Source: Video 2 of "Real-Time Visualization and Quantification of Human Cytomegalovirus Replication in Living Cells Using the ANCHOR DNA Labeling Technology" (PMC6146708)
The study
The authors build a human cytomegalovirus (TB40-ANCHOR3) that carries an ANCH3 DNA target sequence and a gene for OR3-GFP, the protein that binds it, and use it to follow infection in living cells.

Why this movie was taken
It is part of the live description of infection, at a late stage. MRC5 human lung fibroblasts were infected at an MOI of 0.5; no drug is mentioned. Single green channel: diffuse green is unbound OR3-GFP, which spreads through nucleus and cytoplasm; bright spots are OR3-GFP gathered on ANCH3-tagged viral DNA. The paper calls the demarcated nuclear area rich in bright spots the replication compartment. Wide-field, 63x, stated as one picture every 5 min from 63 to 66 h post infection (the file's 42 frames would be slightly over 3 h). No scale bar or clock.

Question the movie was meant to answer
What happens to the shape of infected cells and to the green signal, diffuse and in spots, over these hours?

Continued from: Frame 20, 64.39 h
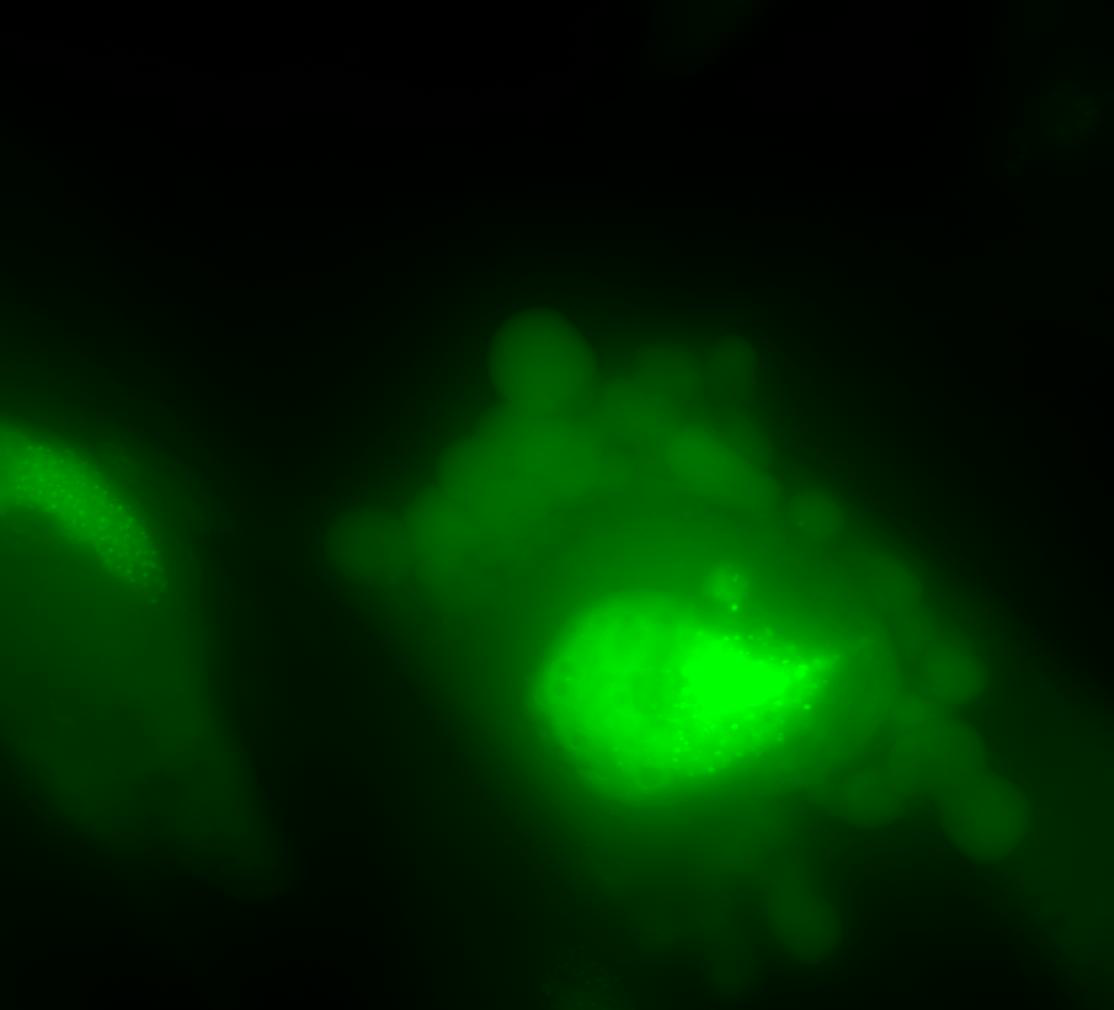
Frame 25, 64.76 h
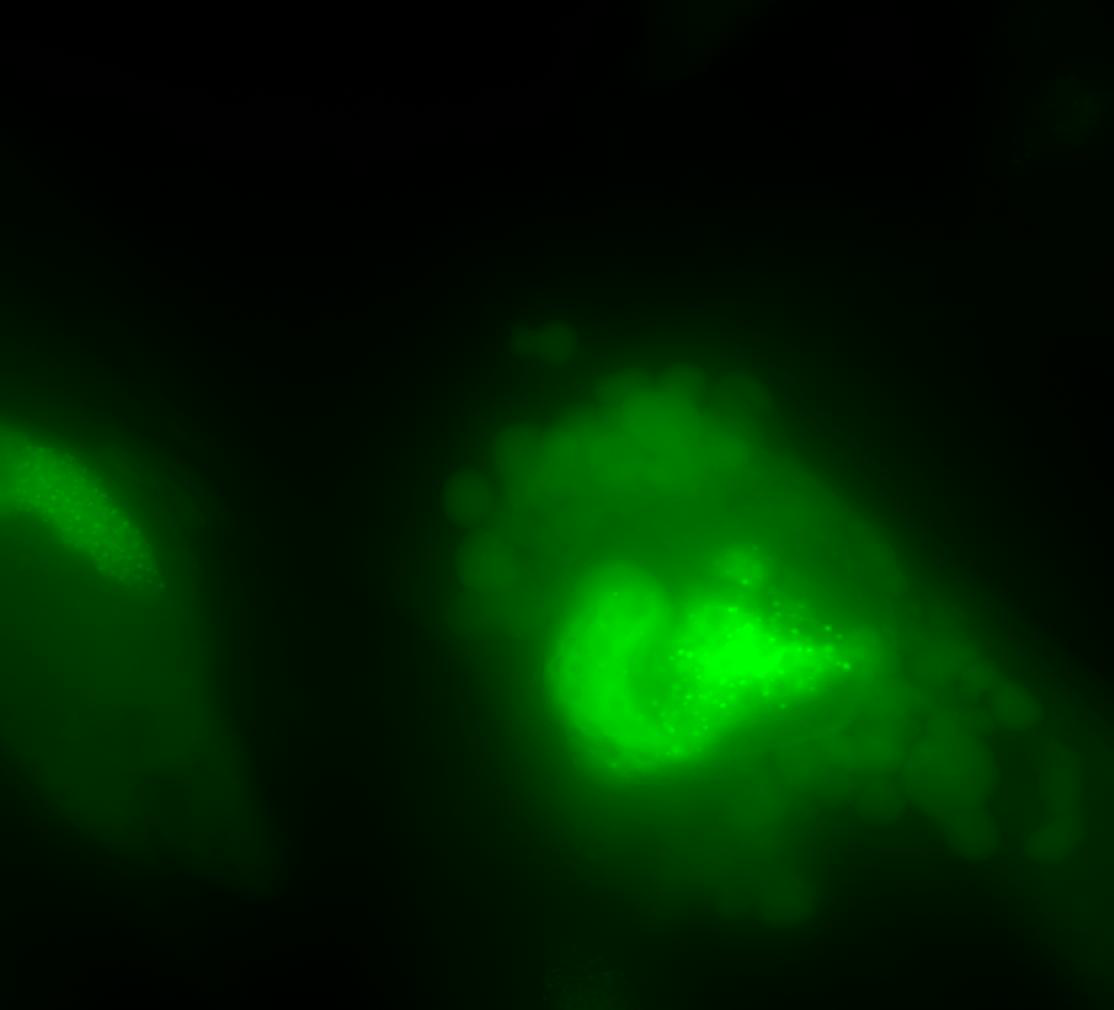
The collapsing fibroblast's nucleus unfolds again while its surface begins to break up. The nucleus stays compact until about 64.54 h. Then a notch opens and deepens, leaving the smoother domain as a curved lobe still joined to the spotted one at its base. The domains had therefore not merged: the compact mass at 64.39 h was largely folding or overlap, and the surviving bridge again favours one nucleus.

By 64.76 h the spotted domain's centre has dimmed locally and its spots resolve again. Thinning of a stacked region could explain this, as could loss of unbound OR3-GFP. Spots spread more loosely around its tip and toward the persistent small body, either in a thin, stretched lobe or escaping through a weakened envelope.

The cytoplasm keeps contracting behind smaller, more crowded blebs. A two-lobed piece separates from the retracting end and shifts position, so some membrane is now probably shed. At the opposite end, a large bleb gives way to a dim, crescent-like outline, perhaps local collapse. The cell body still holds OR3-GFP, so wholesale lysis is not evident.

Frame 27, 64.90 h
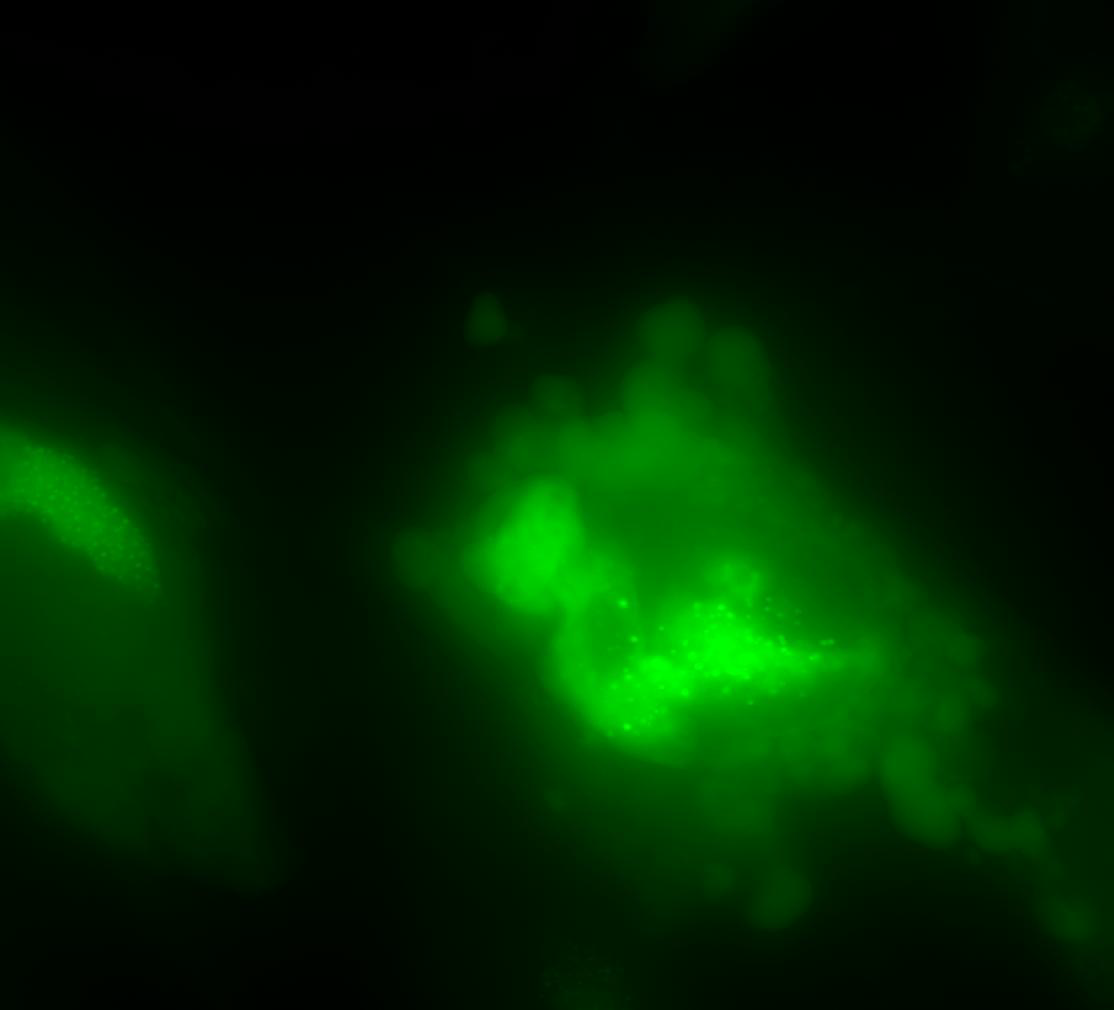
The collapsing fibroblast's nucleus now loses its smoother domain's shape: the curved lobe pushes most of its contents toward the cell margin. The lobe first lengthens and leans outward by 64.83 h. In the next five minutes, its far end balloons into a bright rounded mass, while the part behind it thins to a dim curved neck. This suggests OR3-GFP-rich nucleoplasm escaping through a weak or constricted envelope. The cell's outline has hardly shortened since 64.61 h, so sustained pressure under a tense cortex, rather than further shrinkage, probably drives it; nuclear fragmentation in a death programme is an alternative. The neck still seems continuous, so complete separation is not shown.

The bulge shows no resolved spots, perhaps because it is out of focus or holds mainly unbound protein. Most resolved tagged genomes stay in the spotted domain and its bridge, though a few bright spots now lie in the cleft.

Larger blebs rise at the retracted end, and the opposite end's swellings string out into a beaded chain, probably fragmenting cytoplasm. The cell body retains OR3-GFP, and the neighbour is unchanged.

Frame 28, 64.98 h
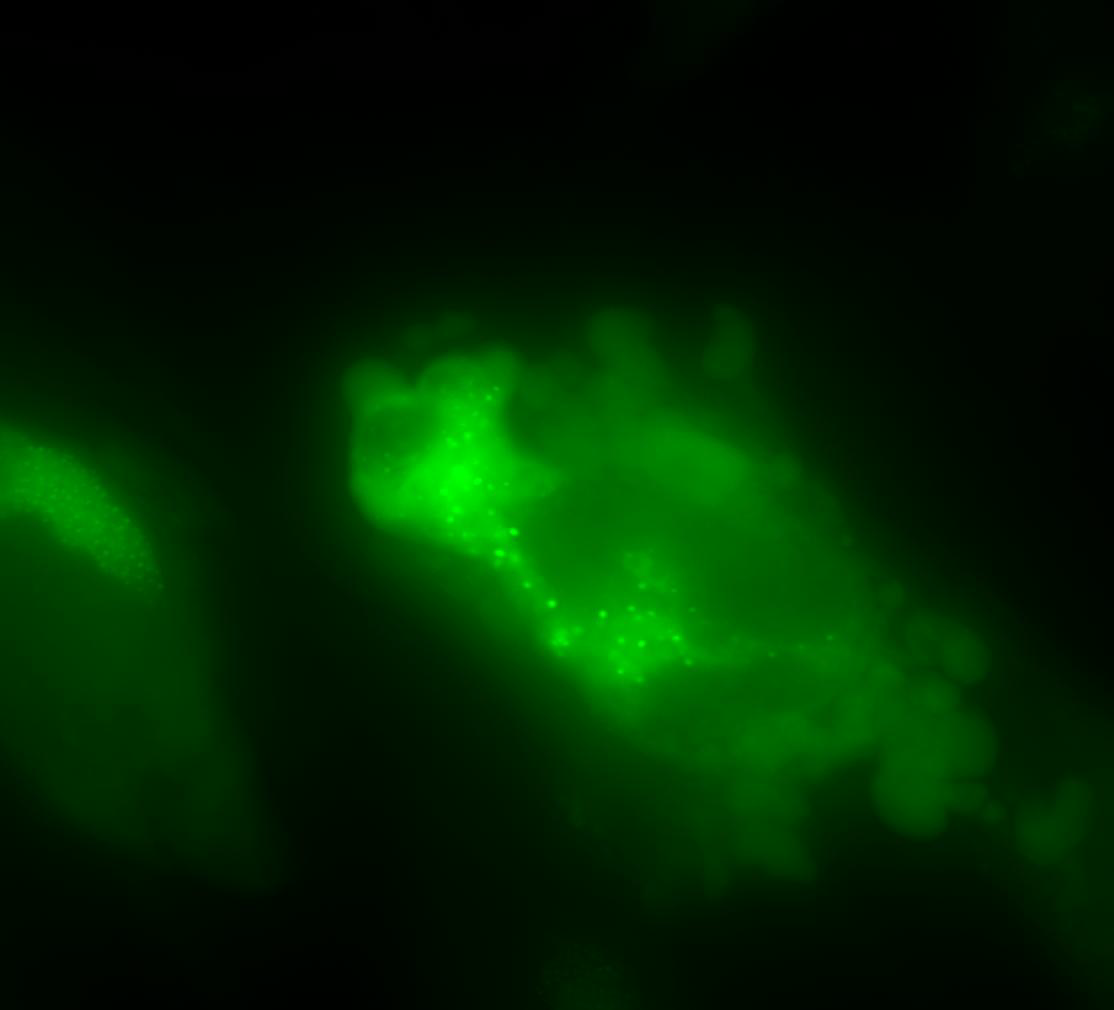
The fibroblast abruptly lengthens again, and much of its nuclear content, tagged genomes included, travels outward with the advancing margin. Within about five minutes the end that had retracted moves out by about a quarter of the cell's length, while the far end stays put and the body narrows by about one seventh. Contraction across the cell could squeeze its contents toward a weak cortex there; release of tension or pull from a remaining attachment are alternatives. Shortening along the cell cannot drive this step.

The bulge becomes a lobed, spot-filled mass, while the original spotted domain shrinks, dims and keeps only scattered spots. A narrow file of spots along the cell edge joins the two, so bulk flow through a constriction probably carries genomes and unbound OR3-GFP together. Some spots may instead have been out of focus in the bulge at 64.90 h, so its smoothness then did not mean it lacked genomes.

The mass keeps sharp, concave edges and wraps a rounded dim space, perhaps a vacuole or a folded lobe. Membrane may still hold it in places, but the loose spots and the faint spotted thread toward the opposite end make envelope rupture more likely.

Blebs at that opposite end swell into a cluster, and the outermost fragment now looks detached. The cytoplasm retains OR3-GFP, so the cell has not emptied.

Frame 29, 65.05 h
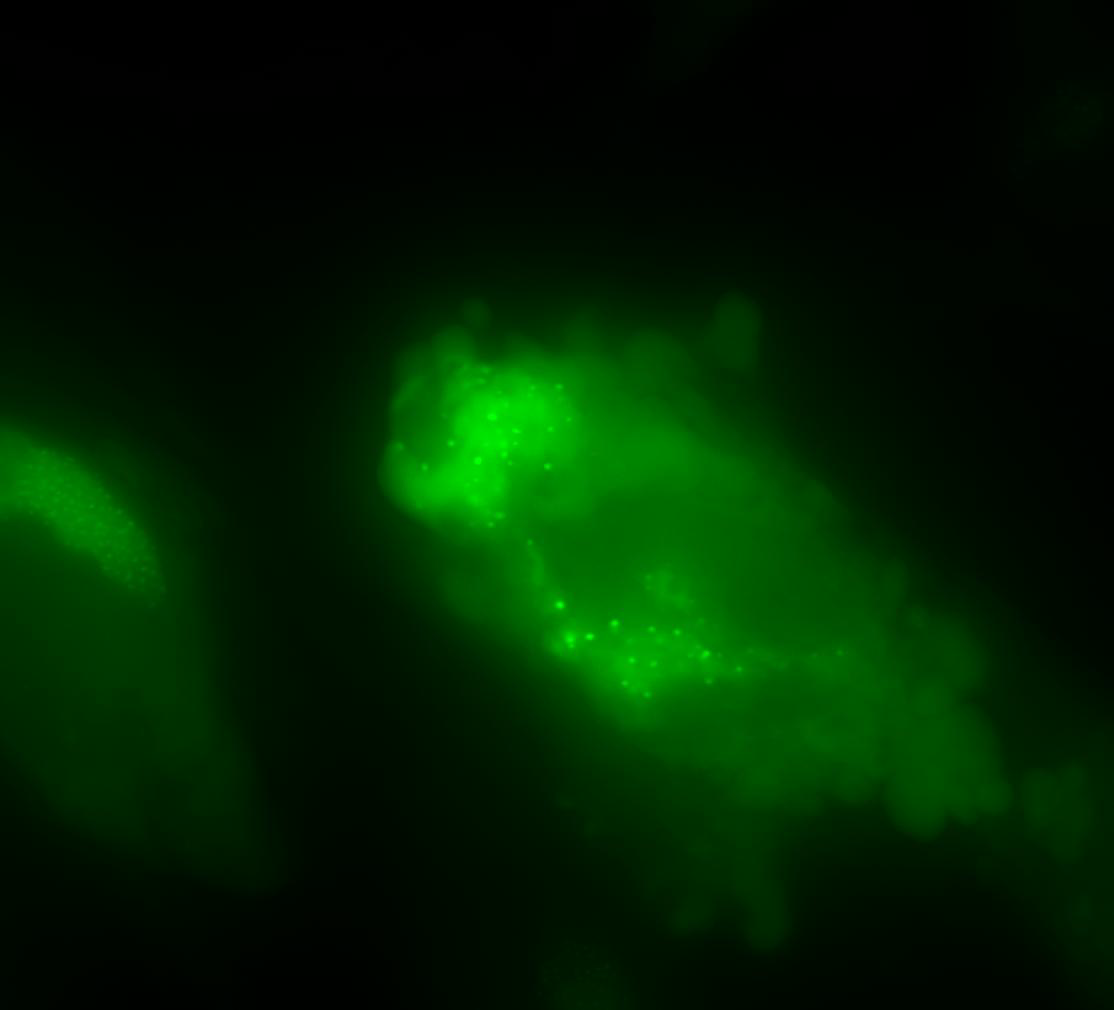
The still-elongated fibroblast now splits its tagged genomes into two pools as the neck between them thins. Within about five minutes the margin pulls back slightly, and the displaced mass moves inward with it and rounds up, losing its sharp concave edges. The spot-filled file along the cell edge becomes a faint strand with only a few spots. The cell's length hardly changes, so recoil of the stretched mass has probably drawn neck contents into it, though some spots may have left focus. The strand still seems to bridge part of the gap, so full separation is not shown.

Genomes in the original domain change little in number, so the bulk outflow seen before has slowed or paused. Its spots stay scattered, some trailing toward the opposite end, which keeps envelope rupture likely. The mass's border with the cytoplasm blurs, perhaps because unbound OR3-GFP leaks out or the thickened cell adds haze.

Blebs shift and lose definition at the opposite end while protrusions on the flank lengthen. The cell body still holds OR3-GFP, and the neighbour remains unchanged.

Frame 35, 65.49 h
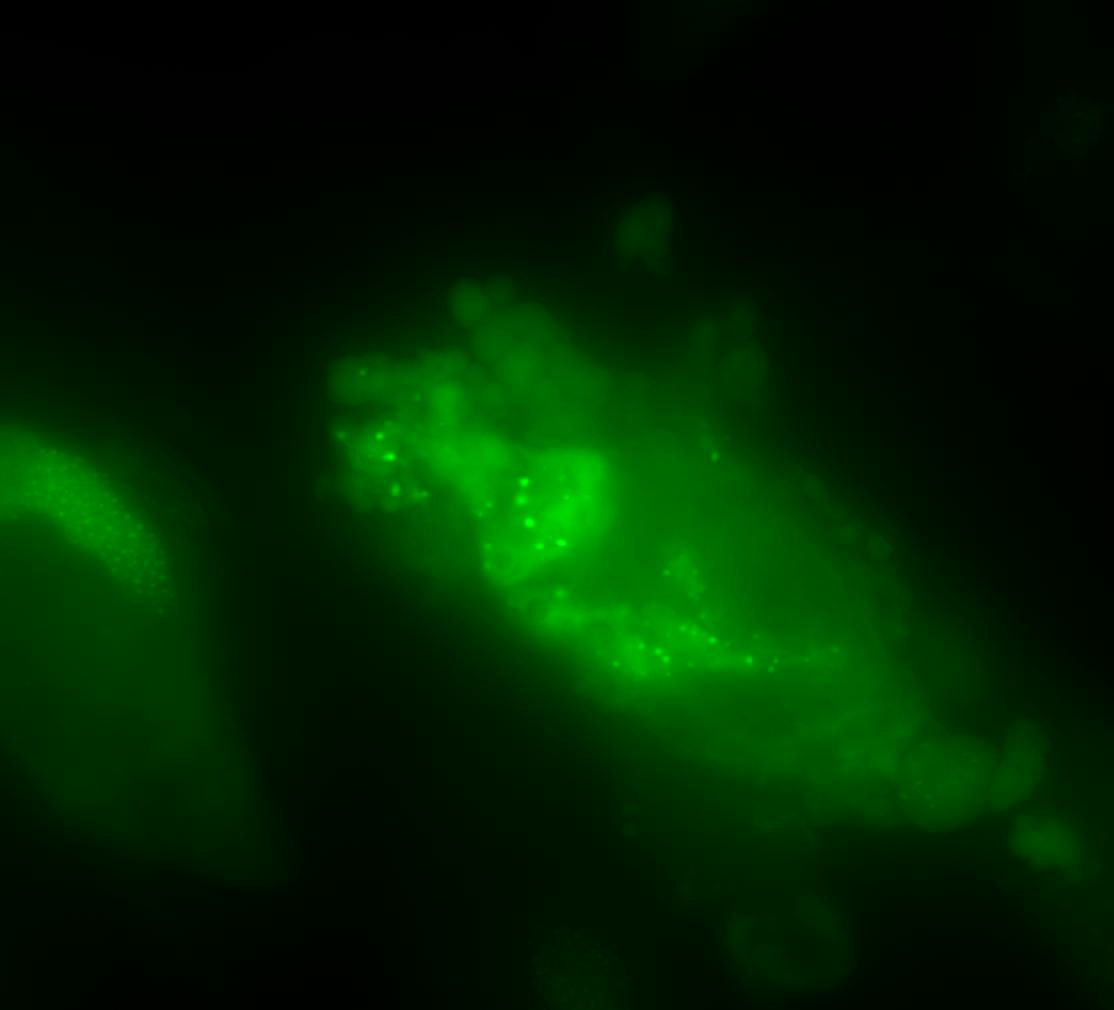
The collapsing fibroblast now breaks up the displaced nuclear mass, carrying tagged genomes into its blebbing margin. From 65.12 to 65.34 h, the mass stretches outward and its spots scatter toward the edge. By 65.49 h, a cluster of bright spots lies among the marginal blebs, while an angular inner body keeps the rest. Blebs that earlier held only diffuse OR3-GFP now appear to contain viral DNA, which suggests nuclear rupture or fragmentation into blebs, although overlap in a thick cell could mimic this. The spots look fewer and coarser, perhaps from genome clustering or defocus.

The inner body shifts back toward the original domain and the gap between them fills in, so the separation at 65.05 h was not lasting. The original domain keeps its spots and trailing thread.

A flank bleb separates by 65.34 h, and rounded pieces detach at the opposite end, so the cell is probably shedding cytoplasm. Its body still holds OR3-GFP, so this is piecemeal fragmentation rather than sudden lysis. The neighbour stays intact.

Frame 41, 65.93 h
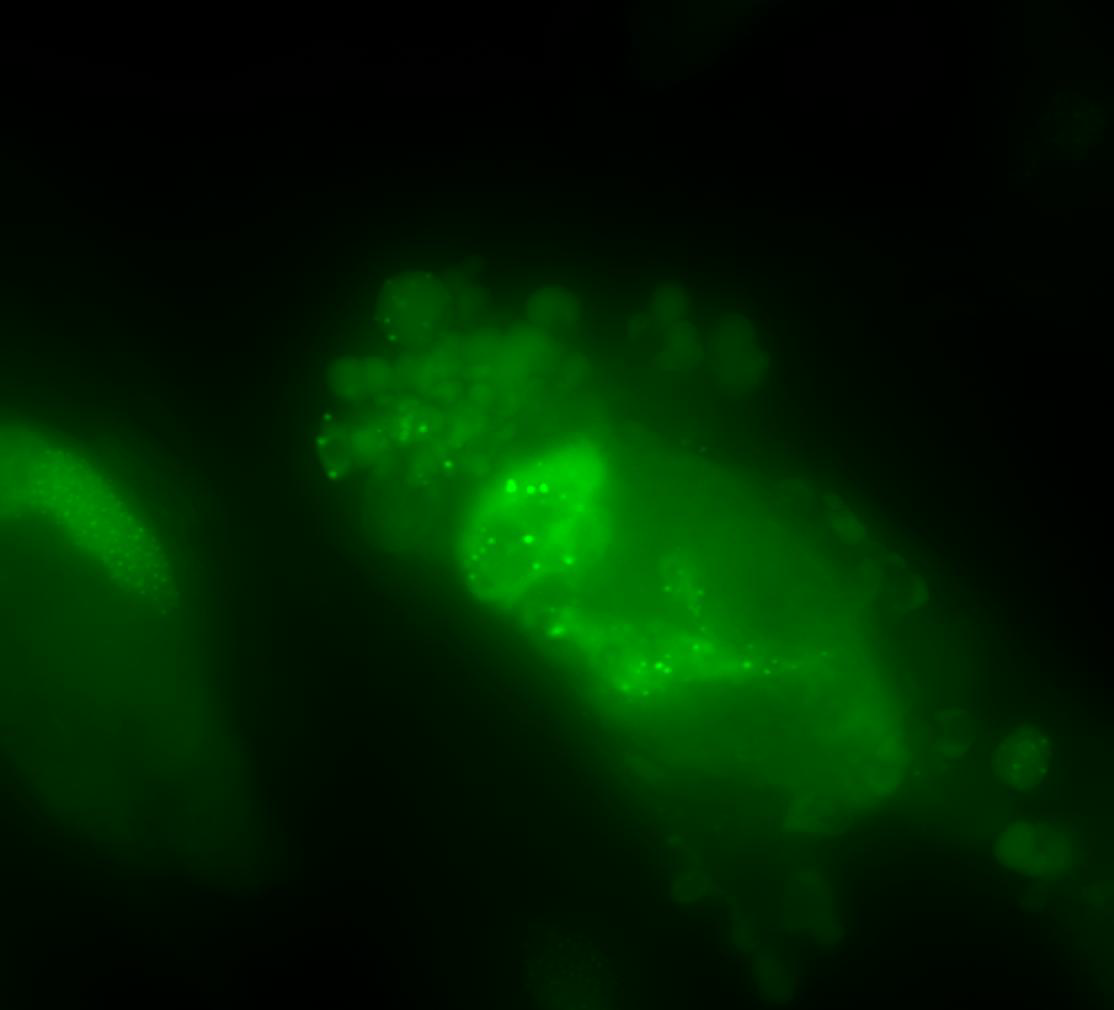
The collapsing fibroblast completes the split of its displaced nuclear mass, and the part left inside stabilises. At 65.63 h the inner body is still drawn to a point toward the blebs. By 65.71 h that link is no longer visible and the body has recoiled into a smooth oval, as expected when a stretched structure is released. It then barely changes, keeping its sharp border, bright OR3-GFP and tagged genomes, so it is probably still bounded by envelope, though a cohesive gel of viral and nuclear material could look similar. Several spots gather near one edge, perhaps genomes clustering.

Spots persist among the marginal blebs after the separation, and by 65.93 h some line bleb rims. That makes simple overlap with the inner body less likely and supports transfer of viral DNA into blebs. A detached fragment near the opposite end now also shows spots, possibly tagged DNA leaving the cell, though not proof of virion release.

The opposite end becomes blunter as its blebs separate. The original domain and its thread persist, the cell body retains OR3-GFP, and the neighbour is unchanged, so wholesale lysis is still not evident.

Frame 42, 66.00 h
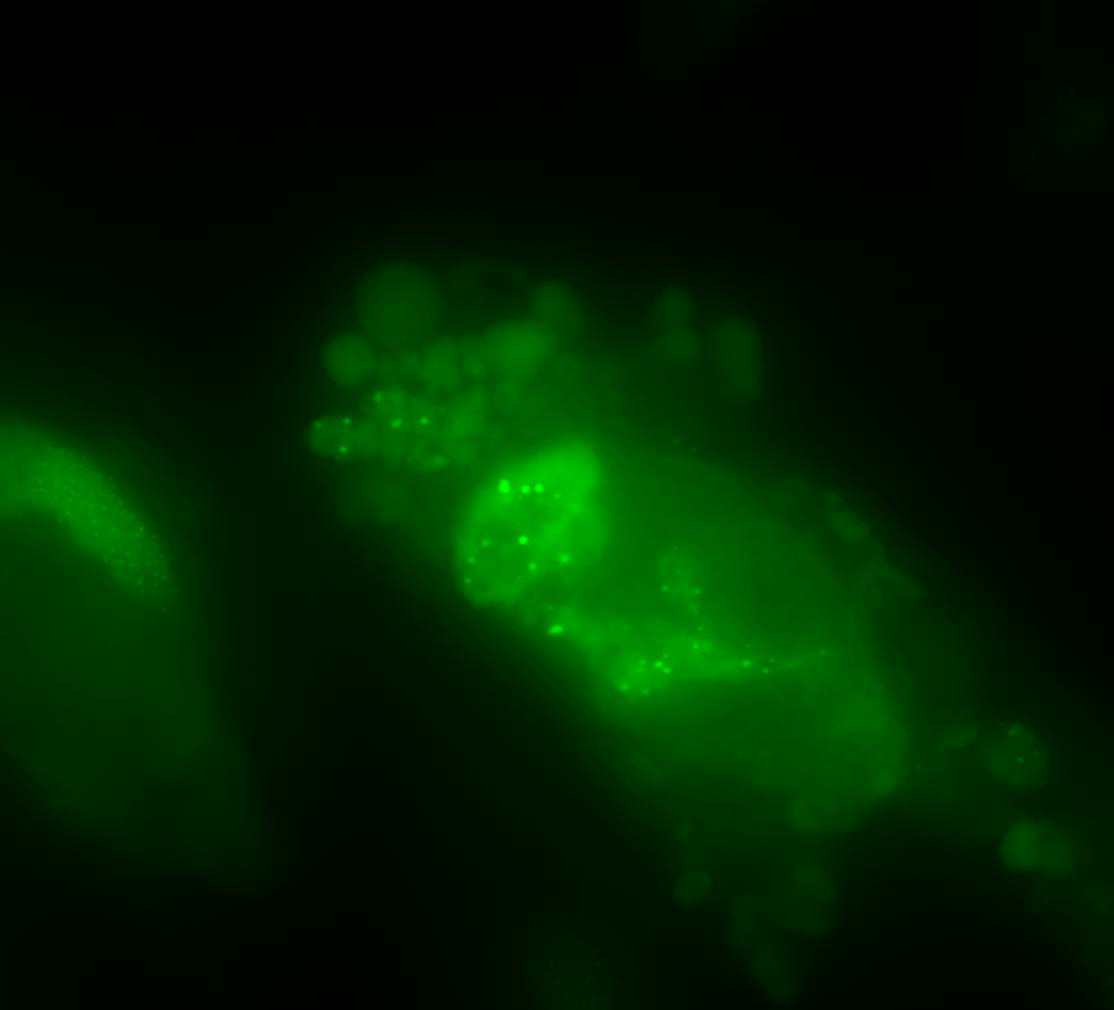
The dying-looking fibroblast keeps remodelling its blebbing margin while its nuclear remnants hold still. Within about five minutes, a bleb that had a dim centre and spots on its rim gives way to a filled lobe carrying several spots, which strengthens the case for viral DNA in blebs. The largest bleb becomes smooth and loses its rim spots, so those may have lain on a neighbouring bleb or left focus. Continued cortical contraction or passive swelling could reshape these blebs.

The inner body keeps nearly the same spot pattern, as do the original domain and its thread, so their genomes are probably held in a cohesive matrix rather than drifting freely.

Over the movie, one cell goes from spread to shortened and nearly round by about 64.6–64.9 h, then lengthens again abruptly and ends as an elongated, blebbing, fragmenting body. Its tagged DNA goes from densely packed to scattered. Its OR3-GFP, nearby fragments included, ends within about 5% of its starting level relative to the neighbour. That neighbour stays intact, so collapse is not synchronous, and neither lysis of the whole cell nor virion release is shown.

